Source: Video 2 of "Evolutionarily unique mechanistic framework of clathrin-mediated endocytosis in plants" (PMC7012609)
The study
The authors use electron microscopy and live TIRF imaging of Arabidopsis thaliana roots, hypocotyls and root protoplasts to describe how clathrin-coated vesicles form at the plasma membrane and what happens to them afterwards.

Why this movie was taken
It is part of following individual vesicles near the cell surface. It shows epidermal cells of the hypocotyl (3-day-old, dark-grown seedlings in the methods); no drug treatment is stated. The line carries CLC2-GFP (clathrin light chain 2, green) and ST-RFP (a Golgi marker); only green is evident in the two frames checked. TIRF lights roughly the outermost 100 nm of the cell. According to the paper, CLC2 labels small endocytic foci and also larger early endosome/trans-Golgi network (EE/TGN) structures. Yellow arrows mark vesicles chosen by the authors. Single panel; printed clock in seconds, 0.0 to 14.1; the exact frame interval is unsure. Scale bar 2 µm.

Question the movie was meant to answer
How does the clathrin signal of individual vesicles behave over time, in relation to the plasma membrane and the EE/TGN?

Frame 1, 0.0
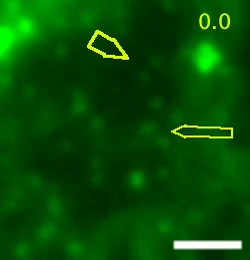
The outer surface of a hypocotyl epidermal cell is taking up membrane through clathrin-coated vesicles, probably caught here at many sites at once. Clathrin triskelia, each made of heavy chains with bound light chains such as CLC2, assemble on the plasma membrane with adaptors such as AP-2. In Arabidopsis roots, the plant-specific TPLATE complex sits around the coat's rim and helps bend the membrane inward against turgor, without needing actin (PMC8691179). CLC2-GFP reports the coat rather than the cargo or membrane, so a fading focus could mean either uncoating or an intact coated vesicle leaving the thin TIRF layer. The movie probes that ambiguity: does clathrin fall off at scission, or does the vesicle carry it inward, perhaps as far as the EE/TGN?

At time zero, the cell has many faint, near-diffraction-limited CLC2 foci scattered over its cortex, probably coated pits or vesicles at different stages. A few much brighter bodies, one roughly 0.8 µm across, carry far more clathrin and are probably EE/TGN lying close to the surface. The diffuse haze may be unassembled cytosolic CLC2 plus out-of-focus structures. Each arrow has at least two weak foci about 0.6 µm apart near its tip, so which vesicle is marked is not yet clear. One frame cannot separate growing coats from departing ones.

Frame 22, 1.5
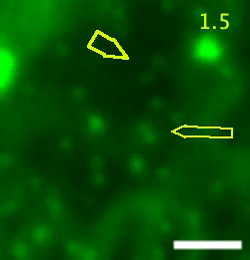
The cell now separates its clathrin into two populations by motion. Many faint CLC2 foci, including a close pair mid-field, hold position for 1.5 s, as expected of coats anchored at the plasma membrane. The large bodies travel: one moves about 0.8 µm along the cortex, another about 0.25 µm. This supports calling them EE/TGN, probably carried by actin-myosin transport or cytoplasmic streaming, as in other plant cells.

A smaller clathrin-bearing body slides away from a fixed focus and, after roughly 0.6 µm, reaches a second one, where the two become a single brighter spot. Overlapping signals could explain that brightness, as could the body moving closer to the surface; fusion is not shown. Another compact focus shifts about 0.4 µm, mostly in the second half of the interval. So some small foci I grouped with coated pits are mobile, perhaps internalised vesicles or small EE/TGN.

Beside the lower arrow, two foci draw together: one stays put while the other slides in, closing their gap from about 0.65 to 0.3 µm between 0.6 and 1.5 s. A coated body is therefore already moving at that site with its clathrin on. The two faint foci near the upper arrow stay apart, and neither site has lost its clathrin yet.

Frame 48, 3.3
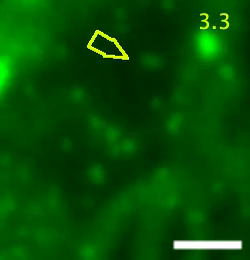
Mobile clathrin carriers are moving among coats that stay anchored at the plasma membrane, often meeting one and then parting. The body that had merged with a stationary focus slides off about 0.5 µm, leaving a weaker focus behind, so the earlier bright spot was probably overlap rather than fusion. The compact mobile focus travels about 0.6 µm to lie beside it, yet they remain distinct.

Near the upper arrow, a faint CLC2 body drifts to an anchored focus, backs away, then returns within a second, perhaps as a vesicle on an intermittent tether.

At the lower arrow, the two converging foci become one compact spot by 2.7 s, and by 3.0 s it has gone from its site. In the same 0.3 s, a weak anchored focus about 1 µm away brightens and elongates. The marked vesicle may have jumped there, still coated, at about 3 µm/s; or it may have left the surface while a different carrier arrived. Lattice growth is too slow to explain the arrival, since whole endocytic events in hypocotyl cells take about 35 s (PMC11361644).

A pair of anchored foci 0.5 µm apart also draws abruptly into one spot. It is brighter than the two together, so extra clathrin has probably arrived or the spot lies closer to the surface. Scission itself is not resolved.

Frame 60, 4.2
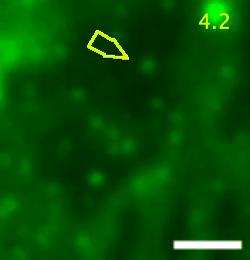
Cytoplasmic transport is sweeping clathrin-rich bodies past endocytic coats that stay put. The large, probable EE/TGN body travels about 1 µm along the cortex in 0.9 s, fastest in the middle third, a speed typical of myosin-driven motion and streaming in other plant cells. The hazy bands of CLC2 also change shape within tenths of a second, suggesting moving cytoplasm rather than membrane-bound clathrin.

At the upper arrow, the visitor and the anchored focus stay two-lobed until 3.9 s, then become one compact spot by 4.2 s. The anchored focus's own site, about 0.3 µm away, is left empty, and the spot carries roughly the combined CLC2 signal. The visitor may therefore have taken the anchored coat with it. The coat leaving inward while the visitor brightened is also possible; neither fusion nor scission is shown.

Where a carrier had arrived near the lower arrow's former tip, the elongated signal resolves in the last 0.3 s into two foci about 0.6 µm apart. One sits back at the original anchored position, so a separate carrier had overlapped it and moved off. The paired coats mid-field tighten into one compact spot that persists. One focus in the central group dims nearly in place, which could be uncoating or simply inward departure; CLC2 alone cannot say which.

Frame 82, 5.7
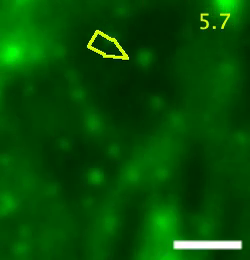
A second large, clathrin-rich body, probably EE/TGN, is carried into this patch of cortex from beyond its edge. It crosses that edge at about 5.1 s, advances quickly until 5.4 s, then slows to about 0.2 µm in 0.3 s. Its lateral entry fits transport along the cortex better than a rise from deeper in the cell. A smaller carrier travels about 1 µm nearby, consistent with cytoplasmic transport. One small focus beneath the shifting CLC2 haze stays put, as expected of a coat held at the membrane.

In the central group, one CLC2 focus slides about 0.2 µm, pauses, then fades over roughly 0.6 s while its neighbour persists. Movement before fading hints that a coated vesicle detached and sank inward, although uncoating after release would look similar.

The arrowed spot stretches near 4.8 s, then becomes compact again, ending about 0.25 µm from its starting point. Its peak drops as it stretches but its total CLC2 signal does not, so no clathrin is lost. Two coated bodies briefly pulling apart would look like this, as would one vesicle moving during the exposure. It now behaves as a mobile, loosely held carrier rather than an anchored pit.

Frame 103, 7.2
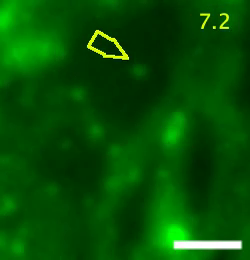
The cell drives the probable EE/TGN body about 2.5 µm along the cortex in 1.5 s. It starts slowly, peaks near 3 µm/s between 6.3 and 6.9 s, then nearly stops and elongates. In other plant cells, the fast compartments that carry myosin XI receptors also average about 3 µm/s (PMC4591342). A second bright body follows the same path, suggesting a shared actin track or cytoplasmic strand. The leader sweeps across a small CLC2 focus, which is still in place after it has gone by, as expected of a membrane-anchored coat.

One coat between the two arrowed areas now gives the clearest departure so far. It had held position since the start, brightens slightly by 5.7 s, then is gone by 6.3 s, one 0.3 s step after being at full strength, without sliding away. A vesicle pinching off and moving quickly inward fits best, because Arabidopsis vesicles are thought to uncoat slowly (PMC11361644). The bright spot made by the paired coats also vanishes within 0.3 s, as a broader, much dimmer CLC2 body appears about 0.5 µm away; it may have moved there or gone inward.

The marked vesicle keeps clathrin while wandering, ending about 0.4 µm from where it stood at 4.2 s, slightly dimmer. Repeated relocation makes a free or loosely tethered coated vesicle likelier than a fixed pit, though its scission was never resolved.

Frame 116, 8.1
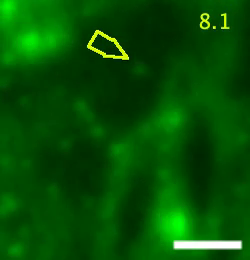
The marked vesicle keeps wandering while its clathrin signal declines. It drifts about 0.3 µm by 7.8 s and is back near its 7.2 s position by 8.1 s, with little more than half the signal it carried before 6.6 s. Such reversals suggest loose tethering or confinement rather than steady motor transport. The dimming may be partial coat loss or a slow retreat through the TIRF layer; fixed foci elsewhere keep their brightness, so bleaching is unlikely.

An anchored coat now breaks away sideways with its clathrin still on. One CLC2 focus, fixed since the start of the movie, holds until 7.5 s, jumps about 0.3 µm by 7.8 s and leaves its old site empty, then stretches toward a nearly fixed neighbour. Release of a finished vesicle fits best, though a small EE/TGN paused at the surface could do the same. In the central group, two softer bodies within the haze draw together by 7.5 s and are lost by 7.8 s while a third focus persists, so they were probably swept along with the cytoplasm.

The leading probable EE/TGN body loses its elongated form and dims abruptly by 7.5 s, and only part of the signal returns, suggesting it tilts or sinks. Its follower slows to a 0.35 µm creep, so transport along that path has largely stalled.

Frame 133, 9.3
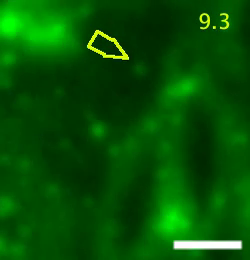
The marked vesicle still carries clathrin, and both its wandering and its dimming have paused. From 8.4 to 9.3 s it stays within about 0.1 µm of its 8.1 s site at a nearly level CLC2 signal, about two-thirds of its earlier value. The loss so far has therefore come in an episode rather than as a steady decline. Partial uncoating that halted would fit, as would a vesicle that sank a little and was then held. Complete, abrupt uncoating has not happened.

The elongated carrier that broke loose moves in steps toward its nearly fixed neighbour. It advances about 0.4 µm by 8.4 s, pauses until 8.7 s, and by 9.0 s overlaps it as one compact, brighter spot. Intermittent actin capture could produce that rhythm, but overlap alone would look the same, so fusion remains unproven.

At the fork in the CLC2 haze, a probable EE/TGN body fades by 8.4 s. By 9.0 s a bright body appears about 0.6 µm away, then moves another 0.4 µm by 9.3 s and elongates. If it is the same organelle, it dipped out of the TIRF layer and resumed transport; a second one arriving is possible. Below it, the large clathrin-rich body shifts only slightly, so transport restarts locally rather than all along the strand.

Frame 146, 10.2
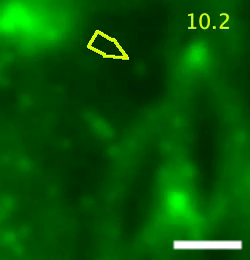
The marked vesicle loses clathrin signal in another step: its CLC2 focus drops by about a quarter between 9.3 and 9.6 s, then stays level to 10.2 s, weak but clear, within about 0.1 µm of the same place. A drop, a plateau and another drop would fit piecemeal coat loss, one of two overlapping bodies leaving, or small steps deeper into the cell. Complete uncoating in one event does not fit.

The compact spot formed when the carrier met its neighbour begins to stretch by 9.6 s, and by 10.2 s it is a dimmer streak almost 1 µm long. One end of the streak sits on a weak focus that has held still since about 9.3 s, close to where the carrier had paused. So the streak is probably several separate bodies in a row: a newly anchored focus, with mobile clathrin sliding away from it. One tubular body being pulled out is less likely.

The probable EE/TGN body at the fork advances about 1 µm in steps: 0.45 µm, a near pause, then nearly 0.6 µm, ending rounder. The large body below moves about 0.5 µm in roughly the same direction, also fastest in the last 0.3 s. That revises my view that transport had restarted only locally; a shared flow or actin track is likely. Several small foci beside them hold still, as membrane-anchored coats should.

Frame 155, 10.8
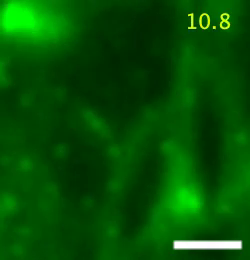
The marked vesicle's CLC2 signal finally disappears. The weak focus persists to 10.5 s, then halves by 10.8 s, leaving a broad trace near background within about 0.2 µm of its 10.2 s site. After seconds of wandering with clathrin attached and stepwise dimming, this end fits a partly coated vesicle sinking inward or shedding its last clathrin. Bleaching is unlikely, because fixed foci elsewhere keep their brightness. No transfer to an EE/TGN body is visible.

The probable EE/TGN body at the fork loses most of its signal within 0.3 s and is gone by 10.8 s. So large a body is more likely to have been carried inward than to have shed all its clathrin. The large body below creeps only 0.3 µm and spreads, so their transport is not tightly coupled.

The 1 µm streak shifts slightly without visibly splitting, but one end stays on the anchored focus while the rest lies between it and the next fixed neighbour. A row of unresolved bodies therefore remains likelier than one long carrier. The next focus holds position, as an anchored coat would.

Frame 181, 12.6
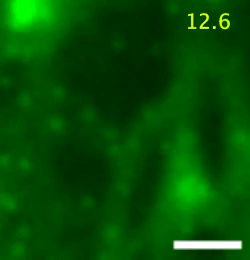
Some clathrin carriers in the cell break away from their sites without visibly shedding CLC2. One focus, fixed from the start of the movie until about 10.5 s, shifts about 0.2 µm and brightens by 11.4 s, slides roughly 0.35 µm between 11.7 and 12.0 s, then reverses and travels about 1.1 µm by 12.6 s, still clearly labelled. If these positions belong to one body, a coated vesicle released and then caught by transport would fit; a passing small EE/TGN could add the brightness. Either way, movement here does not require prior coat loss.

Meanwhile two faint foci become visible in the haze-poor region by about 11.1 s. Each stays in place and strengthens by 12.6 s while another fixed focus nearby stays level, as expected of new coats assembling on the membrane.

The 1 µm streak resolves into two foci about 0.6 µm apart, blurs together at 12.0 s, and ends as two faint foci about 0.9 µm apart. The outer one has not moved; only the inner one shifts and dims. The adjacent focus and several others stay fixed, as expected of membrane-anchored coats.

The large probable EE/TGN body changes shape but shifts only about 0.3 µm, then dims and broadens late, perhaps sinking slightly; its transport has stalled.

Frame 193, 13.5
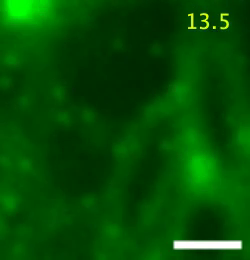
The cell restarts transport of the large, probable EE/TGN body that had seemed stalled. It moves about 0.7 µm toward the fork in 0.9 s, slowest in the middle third, and its spread CLC2 signal draws into a compact spot. So the late dimming at 12.6 s was a pause or brief tilt rather than lasting departure. A CLC2-free region behind it widens, suggesting that another compartment, perhaps vacuole or a plastid, is pushing the cortical cytoplasm aside.

Along the other arm of the fork, a smaller carrier becomes distinct by 12.9 s and then advances about 0.5 µm, slowing as it goes. Both bodies head broadly the same way, consistent with shared streaming or actin tracks.

In the central group, one CLC2 focus shifts about 0.3 µm by 12.9 s and then mostly lingers, while its two neighbours barely move. A loosely held coated vesicle beside anchored coats would fit, though scission is not resolved. Elsewhere, a few small foci weaken in place, leaving uncoating and inward departure equally open.

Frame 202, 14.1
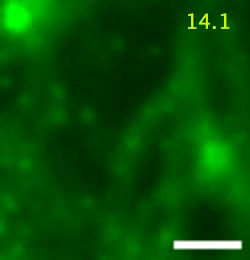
The cell ends the movie still moving cytoplasm beneath coats that stay put. The large probable EE/TGN body travels about 0.6 µm at a steady 1 µm/s, but now moves obliquely rather than straight toward the fork. Its hazy cytoplasmic arm shifts sideways with it, so bulk flow or strand repositioning probably contributes alongside myosin transport. The smaller carrier at the fork lingers to 13.8 s, then is lost in the haze.

The two recently formed CLC2 foci hold position over the haze-poor region, where a vacuole or plastid may be squeezing the cytoplasm thin. Each is about two to three times as strong as when it first became clear at about 11 s, which fits coats assembling in place at the plasma membrane. Without a membrane marker, vesicles tethered just beneath it remain possible. One focus in the central group slips about 0.15 µm and blurs, while its neighbours stay.

Near the second large body, a focus vanishes by 13.8 s as the surrounding haze darkens, so displacement with the cytoplasm is as plausible as uncoating. Overall, this movie shows anchored coats disappearing or moving off, and moving small bodies keeping clathrin; scission and delivery to the EE/TGN remain unseen.

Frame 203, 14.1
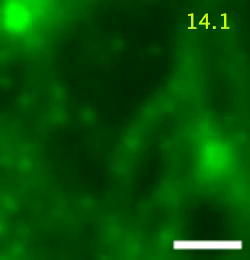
The cell shows no new behaviour here: the clock still reads 14.1 s, and every CLC2 focus and both large, probable EE/TGN bodies are unchanged. The body that was travelling at about 1 µm/s should have shifted roughly 0.3 µm in another 0.3 s, and the cytoplasmic haze should have changed shape too. This is therefore almost certainly the same moment repeated, not a sudden halt in transport, and it adds nothing about coat stability.

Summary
Clathrin coats bend plasma membrane into vesicles, and clathrin also acts at the EE/TGN. CLC2-GFP reports both at this hypocotyl cell's surface. Many small foci hold position, several for 6–10 s from the start, as expected of membrane-anchored coats. Some then leave. One vanishes at full strength within 0.3 s (6.0–6.3 s); others slide off still labelled after 7.5 s and 10.5 s. Two new foci appear near 11 s and strengthen in place. Large clathrin-rich bodies, probably EE/TGN, travel in bursts, peaking near 3 µm/s around 6.3–6.9 s, stalling, then restarting by 13.5 s. Myosin-driven motion and streaming are likely, because the cytoplasmic haze reshapes too and forms a fork.

At the upper arrow, a mobile body joins an anchored focus, and by 4.2 s one spot with roughly their combined signal has left that site. It wanders a few tenths of a micrometre to about 8.1 s, dims in steps and is lost soon after 10.5 s. At the lower arrow, two foci converge, form one spot by 2.7 s and are gone by 3.0 s, as a focus about 1 µm away brightens. No scission or EE/TGN delivery is resolved.

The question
The movie answers partly. Small mobile bodies keep CLC2, so movement does not require prior coat loss. The clearest cases are the anchored foci that move off still labelled and the upper-arrow vesicle, which keeps its full signal through more than 2 s of wandering (4.2–6.6 s) and about two-fifths of it at 10.5 s. In a companion two-colour movie from the same study, a CLC2 focus likewise keeps moving for about 6 s after TPLATE has left it. This favours clathrin persisting after release, with delayed or partial loss, as reviews of plant endocytosis conclude (PMC13176895).

It is not proven here. There is no membrane or scission marker, and uncoating and retreat from the TIRF layer both dim CLC2. Bleaching is a poor explanation, because fixed foci keep their brightness. At 14 s the recording is shorter than a typical hypocotyl event of about 35 s (PMC11361644), so no coat is followed from start to finish. Contact with the EE/TGN is untested: large bodies pass nearby, but no transfer is visible, and no Golgi signal appears.

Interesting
1. The upper-arrow vesicle wanders, reverses, and loses CLC2 in steps separated by plateaus (about 6.9–8.1, 9.6 and 10.8 s). It may uncoat piecemeal, sink in stages, or be two vesicles leaving in turn. Confidence is good for the steps and low for the cause. Track many vesicles with TPLATE and a membrane marker, using two TIRF depths to separate sinking from coat loss.

2. Carriers meet anchored foci with different outcomes: some part again (1.5–2.1 s; 3.0–4.2 s), while others leave as one spot and empty the site (upper arrow, 4.2 s; the close pair, joined by 3.9 s and gone by 7.2 s). Passing carriers might collect finished vesicles, as plant vesicles are reported to cluster (PMC13176895), or these could be chance overlaps. Compare encounters with simulated random tracks, and use two-colour cargo and EE/TGN imaging to detect transfer.

3. Probable EE/TGN bodies move in bursts as cytoplasmic arms and haze-poor gaps shift, while foci nearby hold still; one anchored focus stays put as a large body sweeps over it. Flow may therefore move the EE/TGN without dislodging coats. I am fairly sure of the contrast, unsure of its driver. Other work finds that blocking actin halts early endosomes but leaves clathrin dynamics at the surface unchanged (PMC11361644). Test here with a vacuole marker, labelled actin and myosin XI mutants.

